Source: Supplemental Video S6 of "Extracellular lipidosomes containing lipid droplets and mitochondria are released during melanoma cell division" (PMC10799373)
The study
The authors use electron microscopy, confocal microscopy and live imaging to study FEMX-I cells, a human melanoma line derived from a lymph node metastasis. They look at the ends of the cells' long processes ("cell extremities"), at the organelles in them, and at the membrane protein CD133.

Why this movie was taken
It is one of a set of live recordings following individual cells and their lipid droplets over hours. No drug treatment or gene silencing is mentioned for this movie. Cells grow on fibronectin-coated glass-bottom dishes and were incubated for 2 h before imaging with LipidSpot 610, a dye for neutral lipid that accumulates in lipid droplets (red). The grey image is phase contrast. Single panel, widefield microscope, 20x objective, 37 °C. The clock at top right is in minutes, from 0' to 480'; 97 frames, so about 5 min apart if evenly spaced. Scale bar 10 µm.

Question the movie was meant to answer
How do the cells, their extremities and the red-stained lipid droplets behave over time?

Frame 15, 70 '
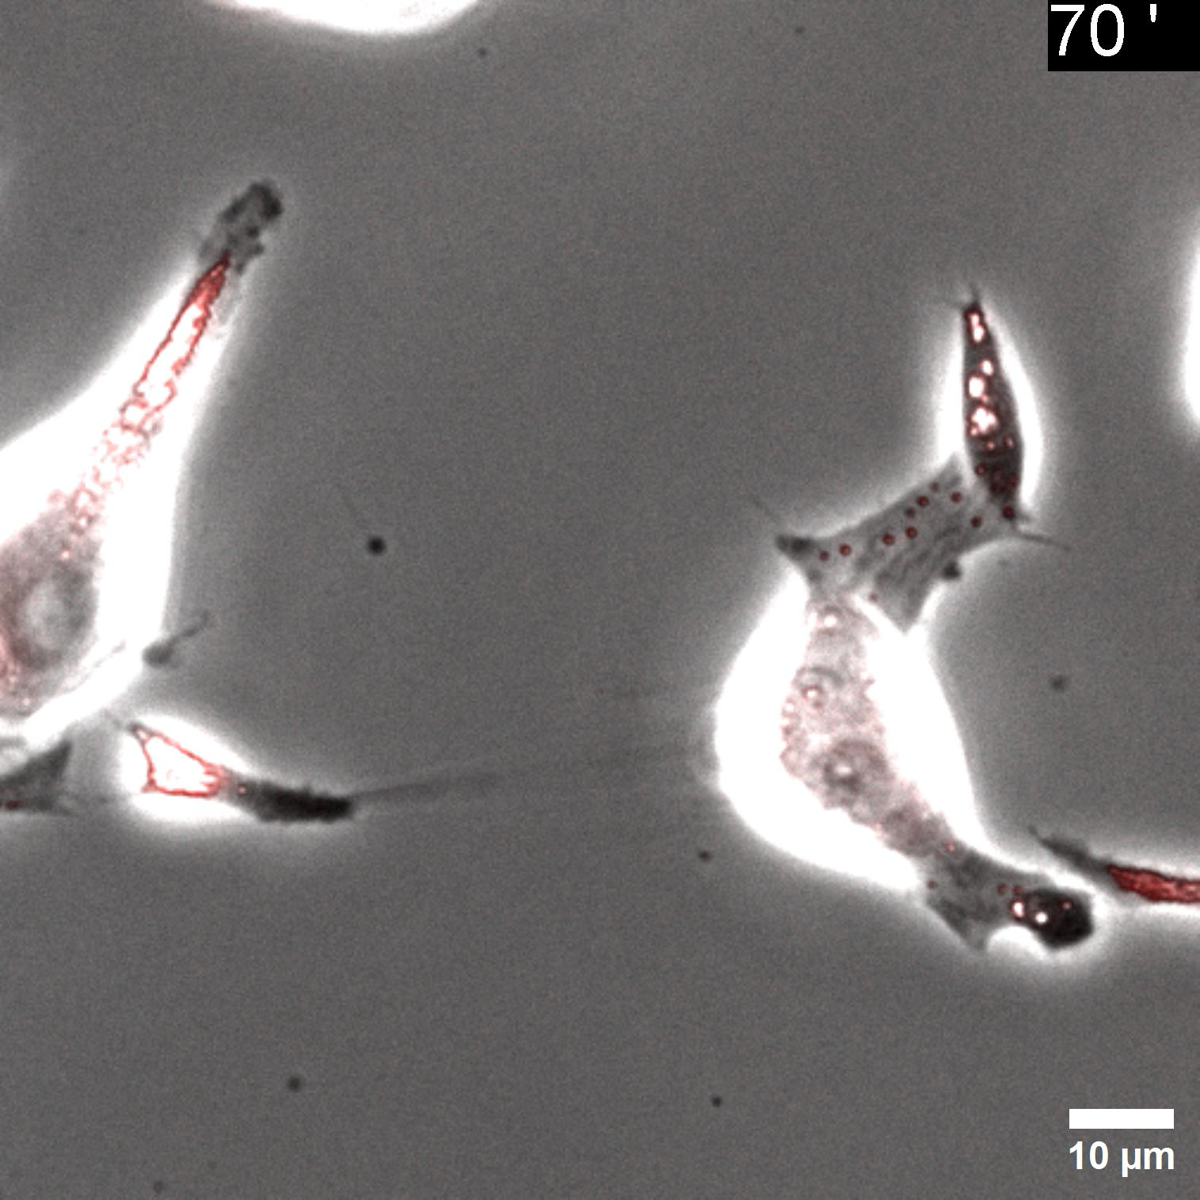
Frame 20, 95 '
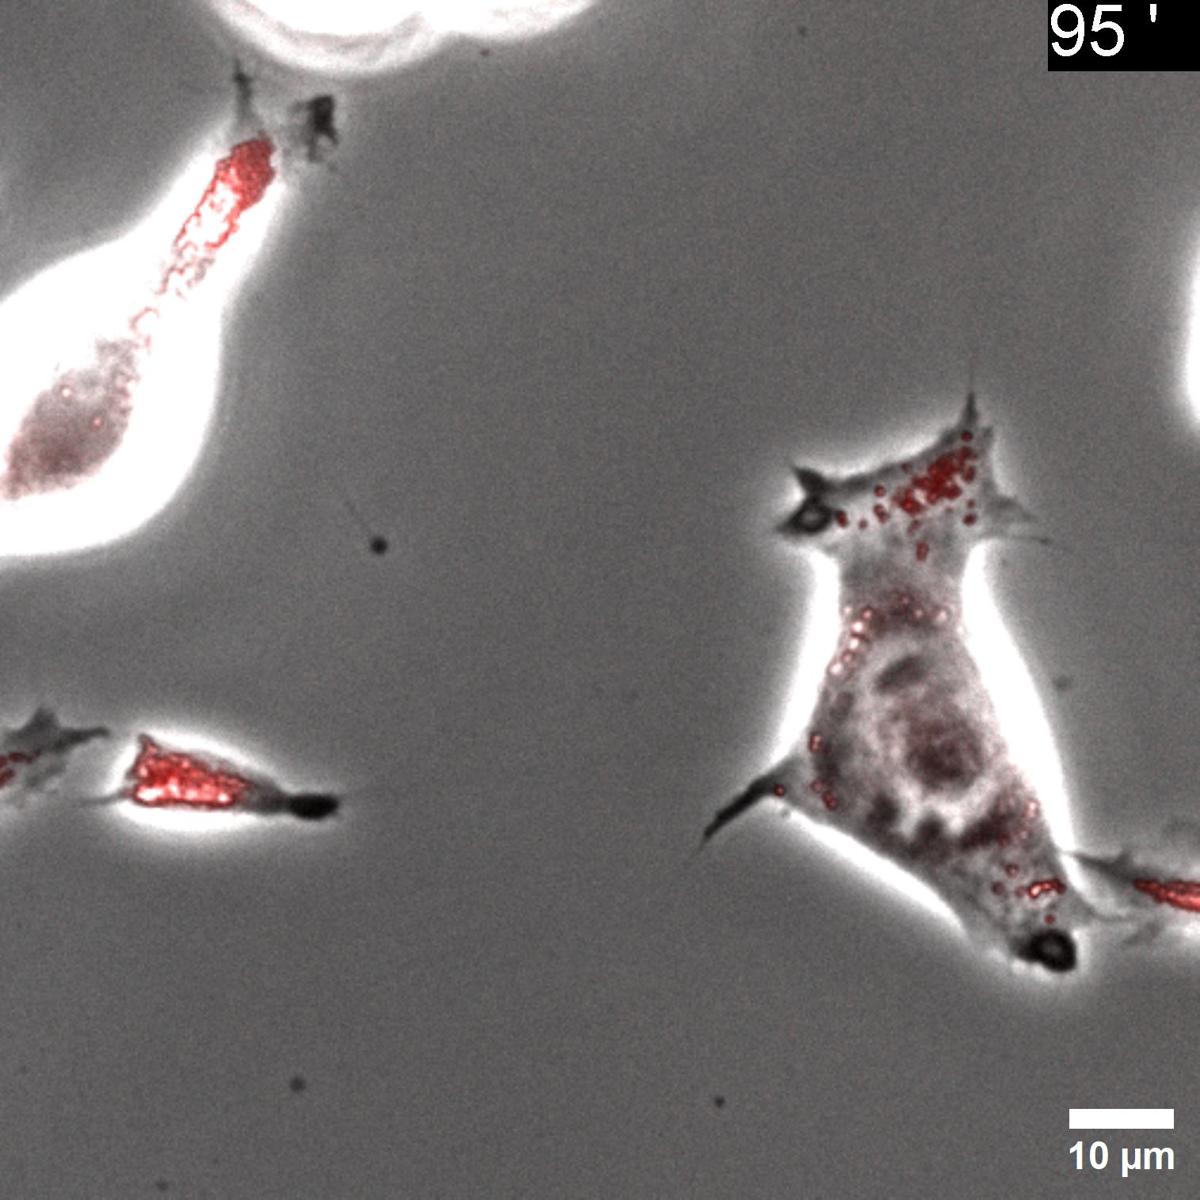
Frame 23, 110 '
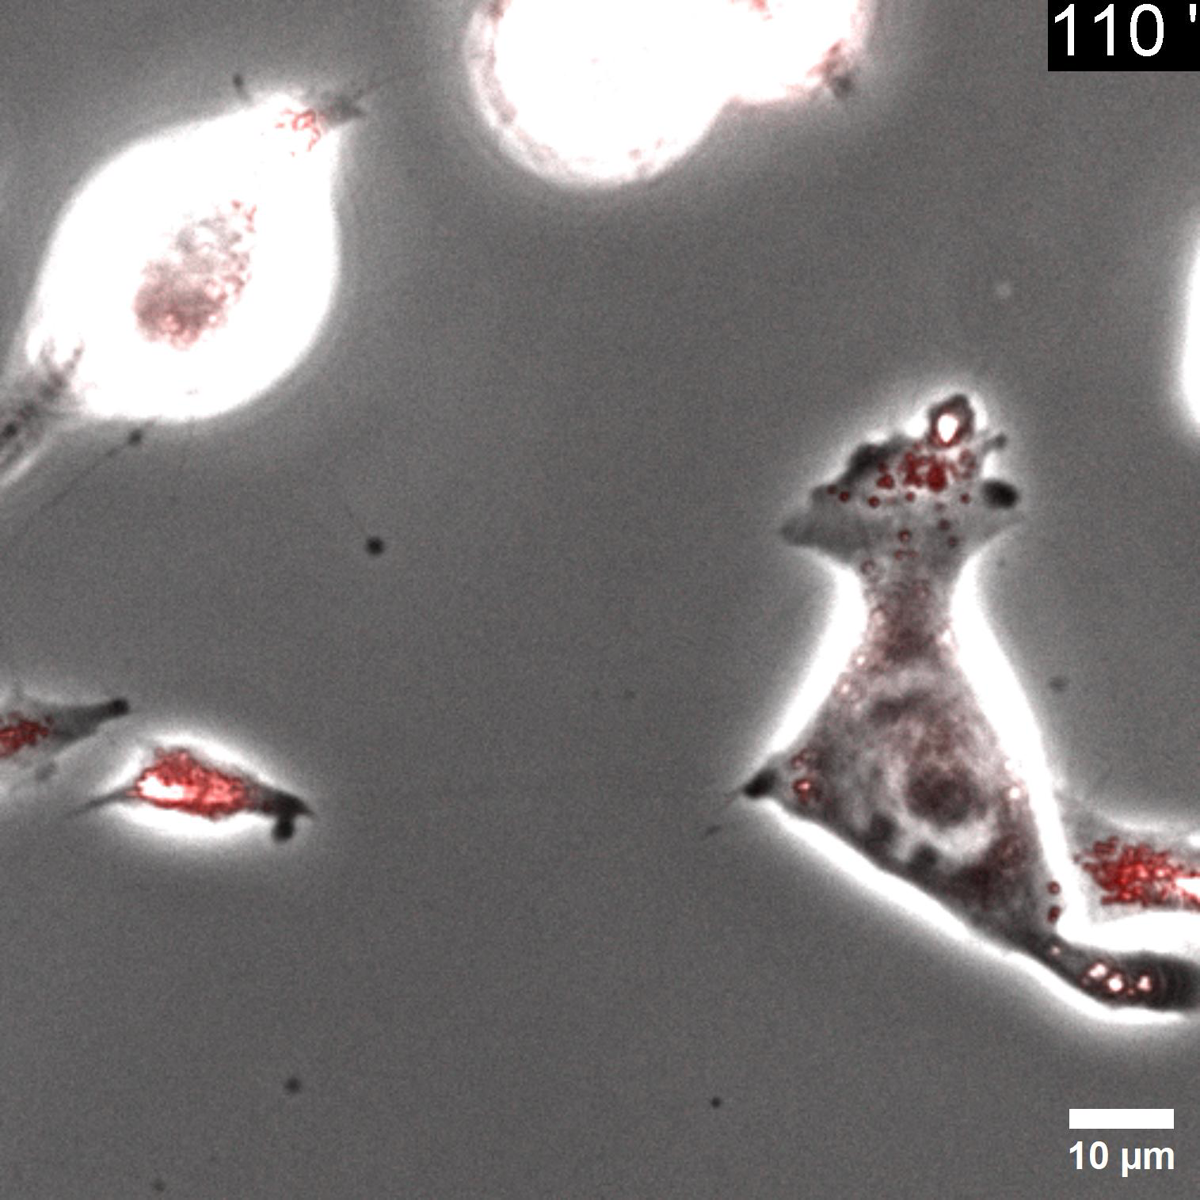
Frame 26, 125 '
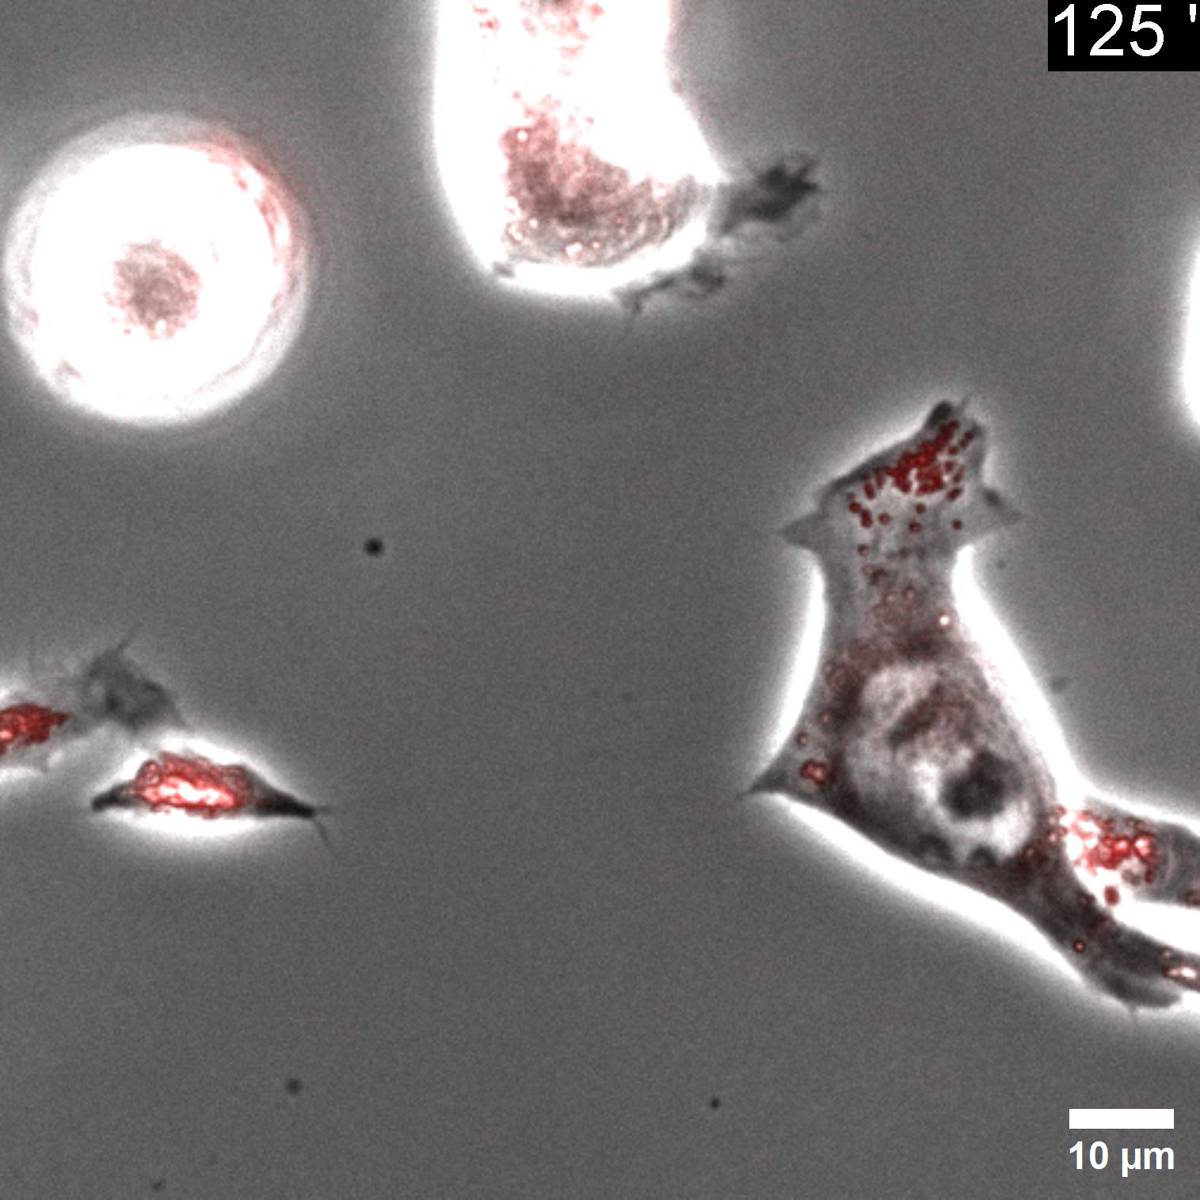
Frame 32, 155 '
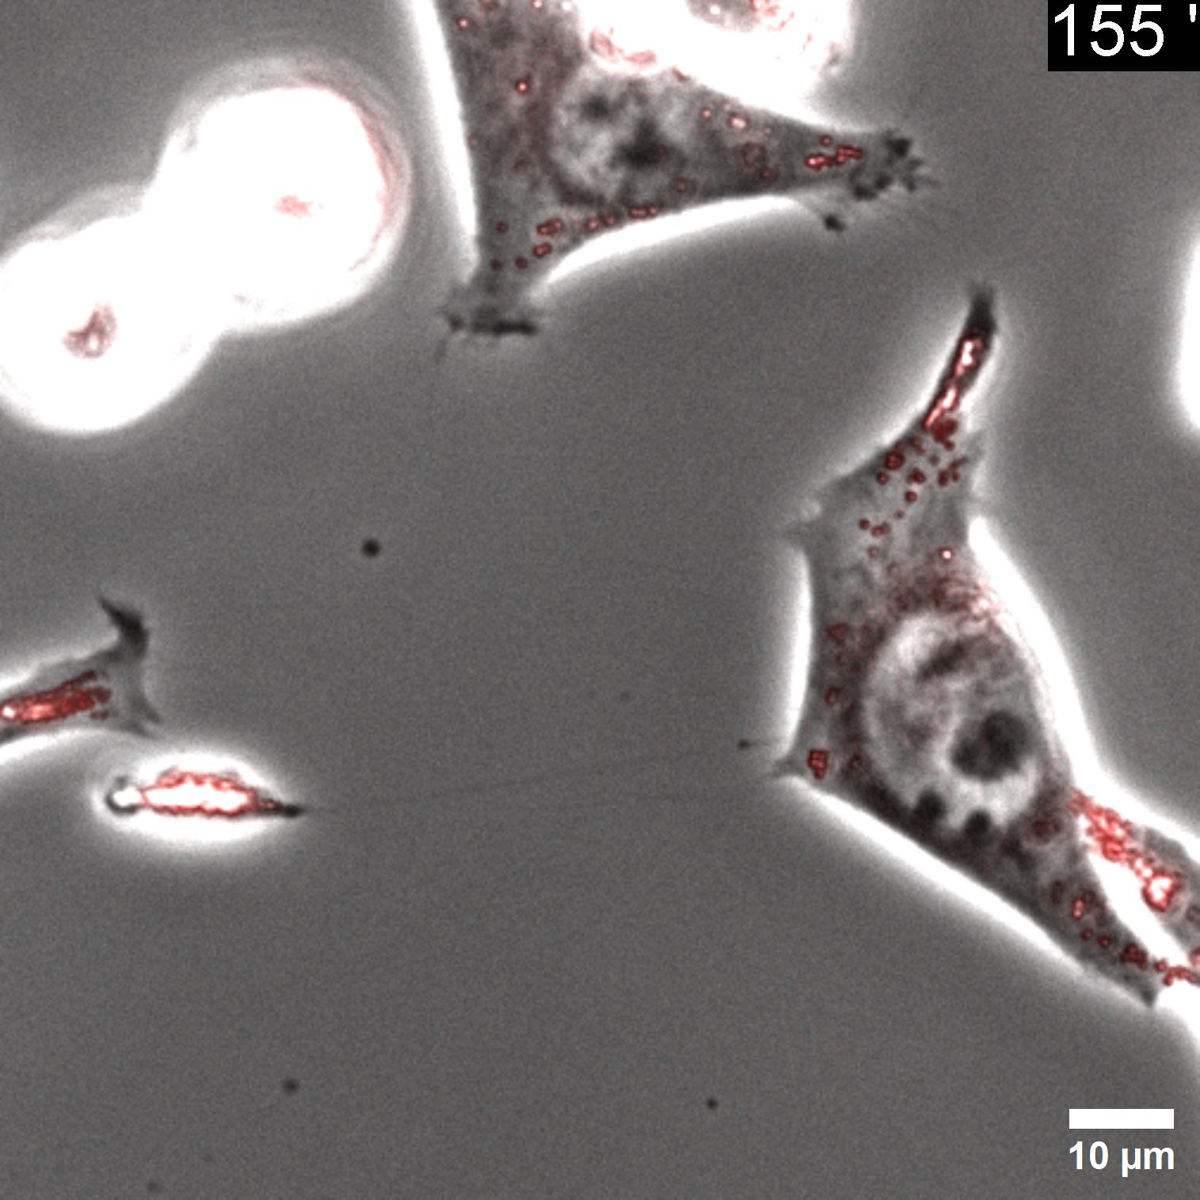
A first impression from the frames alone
A migrating, non-dividing cell sheds a droplet-filled extremity that stays structured for about 410 min. Frames: the neck tears at 65'-70'. The piece keeps packed LipidSpot signal, resorbs and regrows knobs and spikes, then rounds to about 8 µm and is still present at 480'. Established knowledge: enucleated fragments can keep working actin for hours. Inference: this is a large lipid-loaded extracellular body made by migration tearing rather than by mitotic rounding. The lipid could support its survival or be delivered to other cells.

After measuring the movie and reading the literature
Torn-off melanoma cell tip keeps blebbing for hours
In one recording, a crawling melanoma cell tears off one fat-loaded end without a nucleus, and this single piece first moves spikes in and out and then bubbles at its surface until the recording ends almost seven hours later.

First, what is missing: this is one piece from one cell, and the recording has no DNA, membrane-integrity, ATP or actin marker. Whether the piece is alive in the strict sense, and what drives it, cannot be tested here.

What is seen is clear. Between 65' and 70' a crawling melanoma cell recoils to the right while its left end stays stuck, and the neck is drawn out to a faint strand. The nucleus goes with the cell, which neither rounds up nor divides. So the piece is cytoplasm left by migration, as the first reader said.

For about two and a half hours the piece is a spindle whose ends put out and withdraw knobs and spikes. From about 225' it shortens, and its aspect ratio falls from 2.9 to 1.1, ending about 9 µm across. Meanwhile round blebs appear around its edge. They were detected in 88% of 49 late frames; 13% were in the same place 5 min later, no more than after 80 min. Low persistence alone could come from false detections, but the blebs are plain by eye to the end. Two measurements go against a vigorous, cell-like body: blebs fall from about 3 to about 1 per frame, and the piece does not travel. Slow death of the fragment therefore stays a real rival.

Lipid is readable at about 85'-155' only; later the saturated phase image hides it. A cell crawls by at about 355'-410' and does not take the piece up. The ideas that lipid keeps it alive or is delivered are untested.

Of five other movies opened, two show a release, S5 at division and S7 during migration, both of smaller bodies. None shows such blebbing; the S7 body changes shape for an hour, and older bodies in S5 and S8 keep their form. The blebbing is thus 1 of 3 bodies watched being released.

The source paper made this movie to show the release, and Fig. 4C follows this same piece to 400' as a large extracellular lipidosome. I found no account of its later activity in the passages read. The nearest known result is the blebbisome: a single retraction, a severed nanotube, no nucleus, about 9-15 µm, blebbing for days, mouse melanoma included. I found no paper that links the two, within an open-access keyword search.

The central event is therefore already published, and the later activity is most likely one lipid-loaded case of a known kind. A membrane dye, a mitochondrial potential dye and a myosin inhibitor on more migration-shed pieces would settle it.

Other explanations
1. Slow apoptotic-type death of the fragment (about 0.2). For: rounding, shrinking outline, blebbing that begins late and wanes. Against: about 4 h of bleb change without break-up, swelling or loss of phase brightness by 480'. Not separable without a membrane or caspase marker; blebbisomes can also undergo apoptosis.
2. Passive collapse of a dead remnant (about 0.03). For: steady rounding. Against: knobs and spikes regrow and blebs change place.
3. Migrasome or retraction-fibre product (about 0.01). Against: it is the whole end of the process, torn off in one event.
4. Large oncosome (about 0.01). Against: did not bud from a bleb; purified oncosomes were reported not to bleb.
5. Artefact (below 0.01). The body stays in place over 83 frames; saturation affects only the red reading.

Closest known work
Nearest: PMC11906356 (opened; blebbisomes, 2025). Same: one retraction event leaves an attached part of the cell behind, joined by a nanotube that is then severed; no definable nucleus; mean diameters 8.9-14.9 µm, including mouse melanoma B16-F1; continuous blebbing, at least 72-96 h. Differs: other lines; motile; lipid-droplet load not found by keyword; no spindle phase before blebbing in the parts read.
PMC10799373 (opened; source): same event and piece; no description found of activity after release.
PMC11776279 (opened; prominosome review, lipidosomes from division): keyword search gave no blebbisome passage.
PMC12905855 (opened; blebbisome review, 2026): no body-text hit for lipidosome or lipid droplet.
PMC4552846 (abstract only): anucleate fragments of Dictyostelium and leukocytes bleb.
Left as new: one lipid-loaded example in FEMX-I that joins the two descriptions, with a spindle phase before blebbing.

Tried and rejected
Lipid load over time from red pixels: rejected, saturated phase hides red. Frame-difference activity score: not used, mixes drift and passing cells. Dust-spot control: tracker failed. First bleb-detector run failed with an error. Reconnection to the parent: faint lines at about 195' and 255'-295' point from the cell toward the piece but do not visibly join it. Lipid handover to the passing cell: not seen. Not run: bleb detector on the S5, S7 and S8 bodies (compared by eye only).

